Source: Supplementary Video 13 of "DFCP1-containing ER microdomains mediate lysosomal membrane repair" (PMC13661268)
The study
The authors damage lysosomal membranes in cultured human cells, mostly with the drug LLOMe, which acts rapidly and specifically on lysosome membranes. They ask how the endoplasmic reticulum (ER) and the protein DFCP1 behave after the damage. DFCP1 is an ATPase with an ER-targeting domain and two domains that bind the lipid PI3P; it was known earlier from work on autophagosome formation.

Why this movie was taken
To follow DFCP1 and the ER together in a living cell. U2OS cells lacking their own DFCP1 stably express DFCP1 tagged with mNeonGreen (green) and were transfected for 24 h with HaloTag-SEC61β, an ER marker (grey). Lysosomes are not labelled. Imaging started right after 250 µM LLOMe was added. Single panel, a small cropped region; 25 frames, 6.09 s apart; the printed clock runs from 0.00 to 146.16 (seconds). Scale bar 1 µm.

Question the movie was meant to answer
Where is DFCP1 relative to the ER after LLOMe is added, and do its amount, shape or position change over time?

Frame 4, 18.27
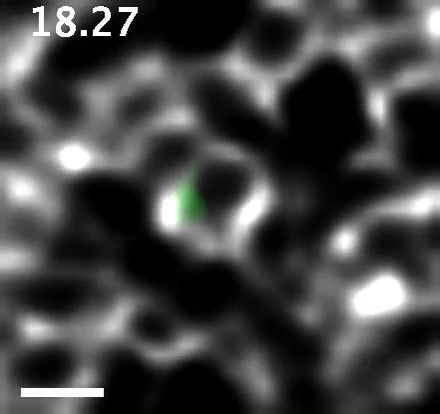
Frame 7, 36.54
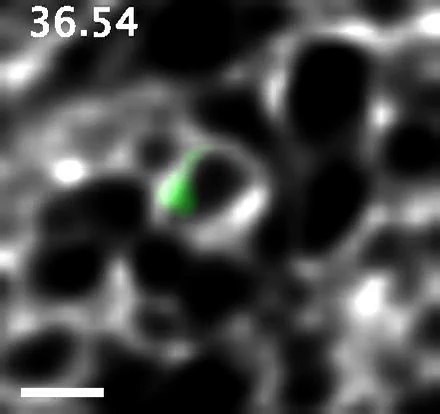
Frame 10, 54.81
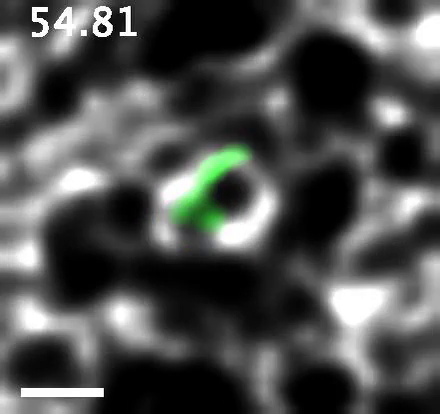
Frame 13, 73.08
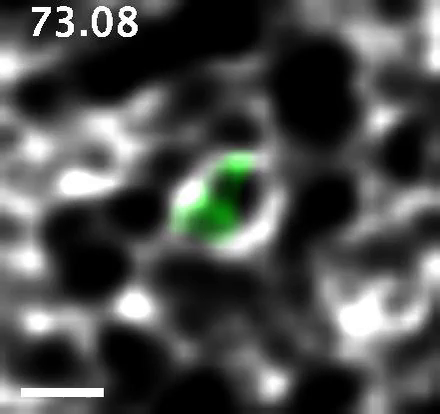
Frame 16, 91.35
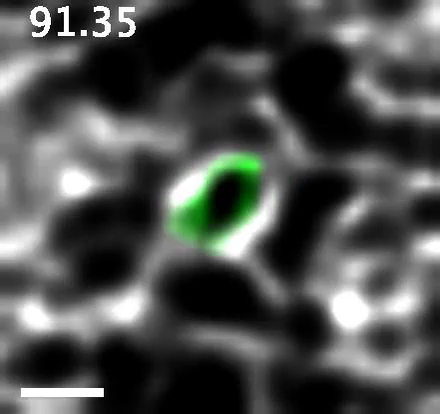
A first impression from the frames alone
DFCP1 grows from a single one-sided patch along the rim and ends as a closed ring around a DFCP1-free interior. Seen: a wedge with a thin tail at 36 s becomes a bright bar of about 1.4 µm by 61 s, and a closed ring with a clear interior by 91 s. Most of the signal gain comes before the ring opens, in about 25 s. Established: DFCP1 binds ER membrane and PI3P, and omegasome rings form in starvation. Inference: a local seed, perhaps a PI3P patch at an ER contact, spreads around an organelle minutes after LLOMe, rather than DFCP1 landing on the whole surface at once. Growth and opening as separable steps would suggest recruitment first and wrapping or reorientation second. Focus change in one optical plane is the main alternative.

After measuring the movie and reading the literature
DFCP1 patch beside an organelle becomes a ring
In this movie, taken right after a lysosome-damaging drug was added, one small patch of the protein DFCP1 brightens and lengthens on one side of an ER-surrounded organelle and then shows up as a ring; the paper already describes spots extending into rings or cups, and whether the bar truly wraps or merely turns to face the viewer cannot be decided.

Missing tests first: this movie has no volume data, no lysosome label, no separate green channel and no bleaching, so total DFCP1, the organelle's identity and the way the domain spreads are untested.

What is seen, in one event, matches the first reader. For 30 s a faint DFCP1 patch lies on one side of a round ER-free space. From 37 to 61 s it lengthens to 1.3 µm and its in-plane signal triples. At 79 s it encloses a dark centre and then mostly stays a ring. About 83% of the rise precedes the first hole. Green over saturated ER is invisible in the merge, so some one-sidedness is hidden, though half or more of the rim is clearly green-free early. The patch is present at 0 s, so its birth is not seen.

Local growth is probably real. At the arrowed site of Video 21, with a separate green panel and the VPS13C rim in view, DFCP1 rises about twentyfold in 160 s and is gone by 330-350 s. But a one-sided start is not a rule: of nine ring sites found automatically there, three start as a spot or bar, one as a dim whole ring, and five are unclear. The arrowed site also gains a second separate patch. With SAR405 in Video 18, structures are fewer and fainter by eye.

How the bar opens is unsettled. In this movie width grows from 0.73 to 1.14 µm without correlation with length or summed signal, as a turning loop would give, and at least three Video 21 sites pass from ring to arc or bar. Against turning, Video 12 signal increases with width and its peak is not lower when wide; its ring-to-bar change coincides with a separate second piece, so breakage fits too; and its narrow frames are display-saturated. I put reorientation at about 50% and true extension round the rim at about 30%. 'Recruitment first, wrapping second' is not established.

The paper already says that DFCP1 arrives as sharply defined puncta that extend into ring- or cup-shaped microdomains, encircling only parts of damaged lysosomes. No source figure could be opened, so legends and text stand in. The nearest other opened paper, PMC10329651, describes the same spot-to-ring sequence in starvation over 200-450 s. All that is left as new is the order of signal gain and opening in a single event, and Video 12 partly contradicts it. The finding is real, but reported and ordinary.

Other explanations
A. A domain extending round the rim until it closes (first reader): for, arc widens to about 200 deg by 55 s; site 3 in Video 21 goes spot, arc, ring over 0-90 s; signal rises with width in Video 12. Against, plateau at 55-73 s and one-step closure here; extra patches at site 4; one dim whole ring at site 5. About 30% as main cause of the opening. B. Focus change or tumbling of a pre-existing ring with constant total throughout: for, single displayed plane and frequent ring-bar-arc changes; against, Video 21 site 4 rise and loss with the organelle in view, and the ER loop stays in view here during the threefold rise. About 15%. C. Display artefact, green hidden under saturated ER: real for parts of the border (hidden arc 55-115 deg in frames 1-8) but too small for a roughly fivefold rise. Under 5%. D. Ordinary autophagic omegasome rather than a lysosome-repair domain: not excludable, no lysosome label; about 20%, independent of A-C.

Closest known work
PMC13661268 (source, opened): same protein, drug and puncta-to-ring/cup sequence; I found no timing of signal gain versus opening in the passages read. PMC10329651 (opened, passages; nearest other paper): starvation omegasomes start as a DFCP1 spot that 'grows and forms a ring-like structure', then mature and constrict, lifetimes 200-450 s; same form and timescale, different trigger. PMC9562894 (opened, passages): puncta grow in diameter, shrink and vanish; starvation. PMC11555699 (opened, passages): review, credits omegasomes to Axe 2008 (not opened). PMC13328759 (not opened, search entry only): VPS13C in lysosome repair. Left as new: only the order 'most signal first, opening later', in one event.

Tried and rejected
Image-wide brightness change: rejected. Green clipping in main movie: none. White masking as full explanation: rejected. Constant-total tumbling for the whole event: disfavoured by Video 21. Video 12 ring-to-bar as proof of pure tilting: dropped, because a second piece was left out of the largest-component measurement and totals follow width. One-sided start as a general rule: dropped, 3 of 9 sites with 1 against and 5 unclear. Video 4 as a seed test: not resolvable.

